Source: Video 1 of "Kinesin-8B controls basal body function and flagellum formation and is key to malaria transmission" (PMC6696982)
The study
The authors examine the location and function of the motor protein kinesin-8B in P. berghei, a rodent malaria parasite, using gene deletion, electron microscopy and live imaging. They focus on the male gametocyte, which after activation replicates its DNA and makes flagellated male gametes within about 10-15 min.

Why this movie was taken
It is part of the live description of where kinesin-8B is during male gamete development. It shows one gametocyte, purified from mouse blood and activated in ookinete medium, from a line with GFP fused to the C-terminus of kinesin-8B at its own gene; no gene is deleted and no inhibitor is mentioned. Green is kinesin-8B-GFP; blue is DNA (Hoechst, as stated for the matching figure). Single panel, widefield fluorescence, 63x oil objective. One frame every 5 s, 10 frames, about 50 s in all; the matching stills are labelled 2-3 min after activation. No clock is printed. The white bar is probably 5 µm, as in the matching figure.

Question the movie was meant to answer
Where is kinesin-8B in the living male gametocyte soon after activation, and does its distribution change over this time?

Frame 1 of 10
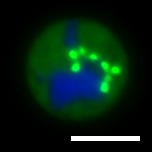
A male gametocyte is a cell poised to divide explosively. In Plasmodium, activation is known to drive three rounds of genome replication, with spindles forming inside an intact nucleus, while basal bodies arise de novo from a microtubule-organising centre at the nuclear surface [PMC8789139]. The basal bodies then seed eight axonemes, built directly in the cytoplasm without intraflagellar transport, and each leaves with a haploid genome as a flagellated gamete. Kinesin-8 motors in other cells walk along microtubules and often regulate their plus-end length, so kinesin-8B could serve the mitotic spindle, the axonemes or both. Its position relative to DNA helps separate these options.

Here, probably 2-3 min after activation, kinesin-8B is already concentrated in about eight foci on one side of the DNA. They form an arc roughly 3 µm across, which its widest gap divides into two sets of four, each with one fainter member. Other work describes kinesin-8B as four foci around a basal-body tetrad that duplicates and separates within 3 min [PMC9098390], so two neighbouring tetrads fit better than motors spread along a spindle, although no basal-body or spindle marker is present and widefield blur hides depth. A weaker diffuse pool fills the cytoplasm but is reduced over the DNA, probably a reserve for recruitment. The DNA is one large, irregular mass plus a weaker patch just beyond the arc, probably a nuclear lobe, and no flagella have emerged.

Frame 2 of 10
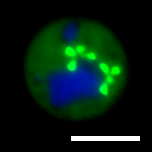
The gametocyte holds its kinesin-8B in the same eight foci over these 5 s: none splits, fuses or is lost. Such persistence suggests the motor is bound to durable structures, still most likely basal bodies or young axoneme bases. The arc opens slightly, its DNA-side end foci separating from roughly 2.5 to 2.9 µm. The foci at one end move most, about 0.3 µm, while the outermost focus at the other barely shifts. Basal bodies might be spreading apart, but the cell outline and DNA edge also shift about 0.1-0.2 µm on the side that moved, so cell drift or flattening could contribute.

The two weaker foci brighten, which could mean continued loading, but most others also look larger or brighter, so refocusing is at least as likely. Faint signal still bridges some neighbours, perhaps short microtubules or just blur. The weaker DNA lobe shortens from about 2.0 to 1.4 µm, its near end receding from the foci; it may have retracted, but the same refocusing could hide part of it. The main DNA mass shows no segregation.

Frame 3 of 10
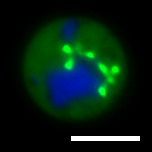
The gametocyte keeps kinesin-8B on the same set of structures, and they continue to spread apart. The DNA-side end foci separate from about 2.9 to 3.1 µm, and the lower pair's gap widens from about 0.8 to 1.0 µm. The cell outline barely grows, so whole-cell flattening explains this less well than before. However, the Hoechst-stained DNA also shifts outward on the side where the foci move most, so the nucleus may be carrying them or rotating; active separation of basal bodies is still unproven.

One focus near the weaker DNA lobe fades to haze while most others shrink or dim. That reverses the previous brightening and favours defocus over motor loading or release, though local loss is possible. Several foci are now tapered, with faint tails toward neighbours. These could be kinesin-8B on short nascent axonemal microtubules or connections between separating basal bodies, but blur or movement could also draw out a spot. The DNA mass still shows no segregation.

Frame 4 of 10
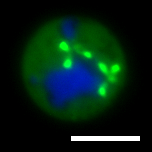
The gametocyte's kinesin-8B structures keep spreading, but unevenly, so the cluster is not simply turning as one rigid body. The focus next to the weaker DNA lobe moves outward about 0.3 µm, the DNA-abutting focus below it only half as far, and their gap widens from about 1.15 to 1.3 µm. The middle focus moves the same general way, while the elongated focus and the far DNA-side one barely move. The DNA and cell edge shift less than the fastest focus, so basal-body separation gains some support, although nuclear deformation or tilt could still contribute.

The tapered shapes persist even on the two nearly stationary foci, which makes movement blur a poorer explanation. Kinesin-8B may therefore coat short microtubules or links between neighbours. The weak focus among the outer group fades and broadens while its neighbours stay bright, probably leaving focus, though local motor loss is possible. The DNA mass still shows no segregation.

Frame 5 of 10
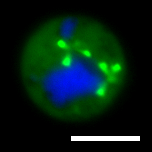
The gametocyte's two sets of kinesin-8B structures are now each spreading from a centre of their own. In the group beside the weaker DNA lobe, three bright foci trail faint tails toward one shared point. In the other, tails converge near the fainter fourth member, which is losing its compact outline. Other work shows two basal-body tetrads at opposite ends of the first mitotic spindle [PMC8789139], so this fits paired sets splaying apart, with kinesin-8B perhaps on short axonemal microtubules or links. No marker here confirms that, and blur may exaggerate the tails.

The first group shifts 0.1-0.2 µm outward. In the second, the outermost focus moves about 0.1 µm the other way, while the DNA-side focus, nearly still before, moves about as far across that direction, so the gap between these two widens from about 1.85 to 2.05 µm. Simple drift cannot explain such divergent motion, though nuclear deformation could. Hoechst brightens by about a third in the main mass and the lobe alike, more likely through focus, illumination or display than five seconds of replication; no segregation follows.

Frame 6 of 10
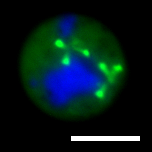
The gametocyte's two kinesin-8B groups keep splaying, and their faint tails are now clearer. In the group away from the weaker DNA lobe, tails from two outer foci meet in a V where the fainter fourth focus sat. That focus is no longer distinct; it may have turned out of the focal plane or be hidden by the overlapping tails. The gap between the V's heads widens from about 0.95 to 1.1 µm, the DNA-side focus moves about 0.15 µm away from them, and a faint second prong shows beside it. The cell outline does not enlarge over this interval, so flattening explains neither the local widening nor the groups' further separation.

In the other group, one tail now stretches inward for nearly 1 µm. Tails that lengthen as their bright heads move apart suggest growing microtubules or stretched links, though focus also affects tail visibility. In cells carrying both markers, the basal-body protein SAS4 sits at the centre of four kinesin-8B foci [PMC9098390], and the kinesin-8B motor domain is plus-end directed [PMC9669022]. The basal bodies here therefore probably lie near the shared centres, with the heads on the axoneme side. The main DNA mass remains unsegregated.

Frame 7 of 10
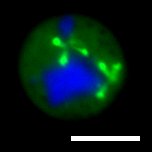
The gametocyte keeps splaying the kinesin-8B group beside the weaker DNA lobe, while the other group rearranges more than it spreads. In the first, the two leading foci move outward about 0.2 µm and the third about 0.14 µm, so gaps widen slightly and all three tails still point to a common centre. The DNA and cell edge shift the same way, so nuclear movement probably contributes.

In the other group, the gap that had widened slips back to about 1.0 µm, so its separation is not steady. Signal at the V's junction brightens into a broad body as the outermost head dims. The fourth member may be coming back into view there, so that each group holds three sharp members and one lying out of plane, matching a tetrad. Motor redistributing along a microtubule, or tilt of that arm, could look the same.

The persistent head-and-tail form suggests kinesin-8B on short polarised structures, probably nascent axonemes with their basal bodies, though no marker in this cell shows which end is which. The main DNA mass changes shape but does not segregate.

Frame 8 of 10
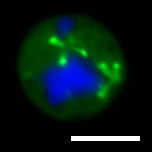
The gametocyte now shows much of its kinesin-8B along short rods rather than only in compact heads. Beside the weaker DNA lobe, the leading focus moves outward about 0.25 µm and a bright tail roughly 0.8 µm long trails it. Its gap to the DNA-abutting focus widens from about 1.4 to 1.6 µm, while that focus and the third keep their spacing, so one member is doing most of the splaying. The lobe and cell edge shift less, making nuclear drift an incomplete explanation.

In the other group, heads dim or blur as tails broaden, and the V's two heads draw about 0.1 µm closer. Motor could be spreading along growing axonemal microtubules, but rods tilting into focus would look similar. The third focus's thin, sharp tail makes pure blur less likely.

Faint kinesin-8B signal also appears across the DNA, near the opposite cell edge, perhaps an out-of-focus structure; one frame cannot establish recruitment. The DNA remains unsegregated.

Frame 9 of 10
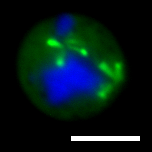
The gametocyte now shows kinesin-8B as two sets of short rods, and the first set changes its angles more than its lengths. The DNA-abutting focus moves outward about 0.25 µm while the third focus hardly moves, opening their gap from roughly 1.65 to 1.9 µm. The leading rod shifts almost as far without clearly lengthening, but mostly by swinging about 10° toward the DNA-abutting focus, so the gap between those two narrows slightly, from about 1.6 to 1.5 µm. Rods that pivot and shift suggest they are being repositioned more than grown over these 5 s. The haze beside the weaker DNA lobe has drawn out into a faint streak about 1 µm long. It runs alongside the third member's tail and passes the common centre instead of clearly pointing to it, so it could be an out-of-focus fourth rod, but its identity stays open.

In the other group, motor signal evens out along the V's outer arm, fitting kinesin-8B along a young axoneme, though tilt could do this too. The V's heads are back near 1.0 µm apart, so their earlier approach was fluctuation. The faint spot across the DNA has gone, giving no support for recruitment there. The main DNA mass remains unsegregated.

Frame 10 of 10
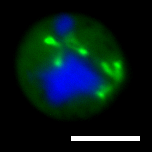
The gametocyte ends the sequence with kinesin-8B on two separated sets of short rods beside the DNA, the first still splaying. Its leading rod moves outward about 0.2 µm, nearly three times as far as the third, and the gap to the DNA-abutting focus widens from about 1.5 to 1.7 µm. The V's heads close to about 0.9 µm, another fluctuation. The faint streak beside the weaker DNA lobe has blurred into haze that seems to join the third member's tail, so a fourth rod there is still unproven.

Over 45 s, the two groups' centres have moved from about 2.3 to 3.7 µm apart and the DNA-side end foci from about 2.5 to 3.9 µm, as compact spots became head-and-tail structures. This fits basal-body tetrads separating while kinesin-8B loads onto nascent cytoplasmic axonemes, although refocusing and nuclear movement contribute. No spindle-like signal crosses the DNA, which remains unsegregated, and no flagella have emerged. The pattern points to a role in axoneme building rather than mitosis, but location alone cannot prove function. Gene deletion in other work supports it: the genome still replicates, but flagella assembly fails [PMC9669022].

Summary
After activation, a *Plasmodium* male gametocyte is known to replicate its DNA three times inside an intact nucleus, while basal bodies seed eight axonemes in the cytoplasm. At the start (probably 2-3 min after activation), this cell already held kinesin-8B in about eight compact foci beside the DNA, over a diffuse cytoplasmic pool. The foci formed an arc divisible into two sets of four. They then spread unevenly: the end foci nearest the DNA separated from about 2.5 to 3.1 µm by 10 s and to 3.9 µm by 45 s, and the two groups' centres from about 2.3 to 3.7 µm. By 20-25 s each group had tails pointing toward its own centre, and by 35 s kinesin-8B extended along short rods. The cell's mean diameter grew by no more than about 5%, too little to explain the spreading. The likeliest process is two basal-body tetrads separating as kinesin-8B loads onto nascent axonemes, as two-marker imaging describes at this stage [PMC9098390], though refocusing and nuclear movement contribute. The DNA did not segregate and no flagella emerged.

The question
The movie answers partly. Kinesin-8B lies mainly in discrete structures beside the DNA, with a weaker diffuse cytoplasmic pool, and no spindle-like signal crosses the DNA in any frame. Its distribution does change: about eight compact foci in an arc (frame 1) separate (frame 3), become two groups of heads with tails (frame 6), and appear as short rods (frames 8 and 10). The separation is clear. Lengthening is less certain, because widefield blur and tilt can mimic it, and the count of eight cannot be held throughout. The paper's companion movie of another cell shows the same two-group, head-and-tail layout with tails near 2 µm, which favours real axoneme growth. Without basal-body, axoneme or spindle markers, basal bodies and young axonemes remain an inference. One cell over 45 s cannot establish how typical this is.

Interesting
1. Each group has bright outer heads and tails that converge. Elsewhere SAS4, a basal-body protein, sits at the centre of four kinesin-8B foci [PMC9098390], so basal bodies probably lie near the convergence points and the heads on the axoneme side. I am fairly sure of the arrangement, less sure of the polarity in this cell. Expansion microscopy with SAS6 or centrin, tubulin and kinesin-8B-GFP would resolve this and test for tetrads.

2. The DNA mass has a peak facing the first group's centre that advances about 1.2-1.3 µm over the movie, nearly as far and in roughly the same direction as that group. A second corner faces the other group but does not follow it. Nuclear poles may be coupled to the separating basal-body sets before chromosomes segregate. My confidence is low, since nuclear deformation or focus could do this. Live imaging of kinesin-8B with NDC80 and a nuclear-envelope or spindle-pole marker would test whether they move together.

3. Tails reach nearly 1 µm within about 25 s while diffuse signal dims by about a tenth. Motor could be drawn from the cytoplasm onto growing microtubules, but total signal also falls by about a fifth, so bleaching, focus and tilt are strong alternatives. My confidence is low. Fast three-dimensional imaging with labelled tubulin, bleaching controls and FRAP would separate growth from recruitment.

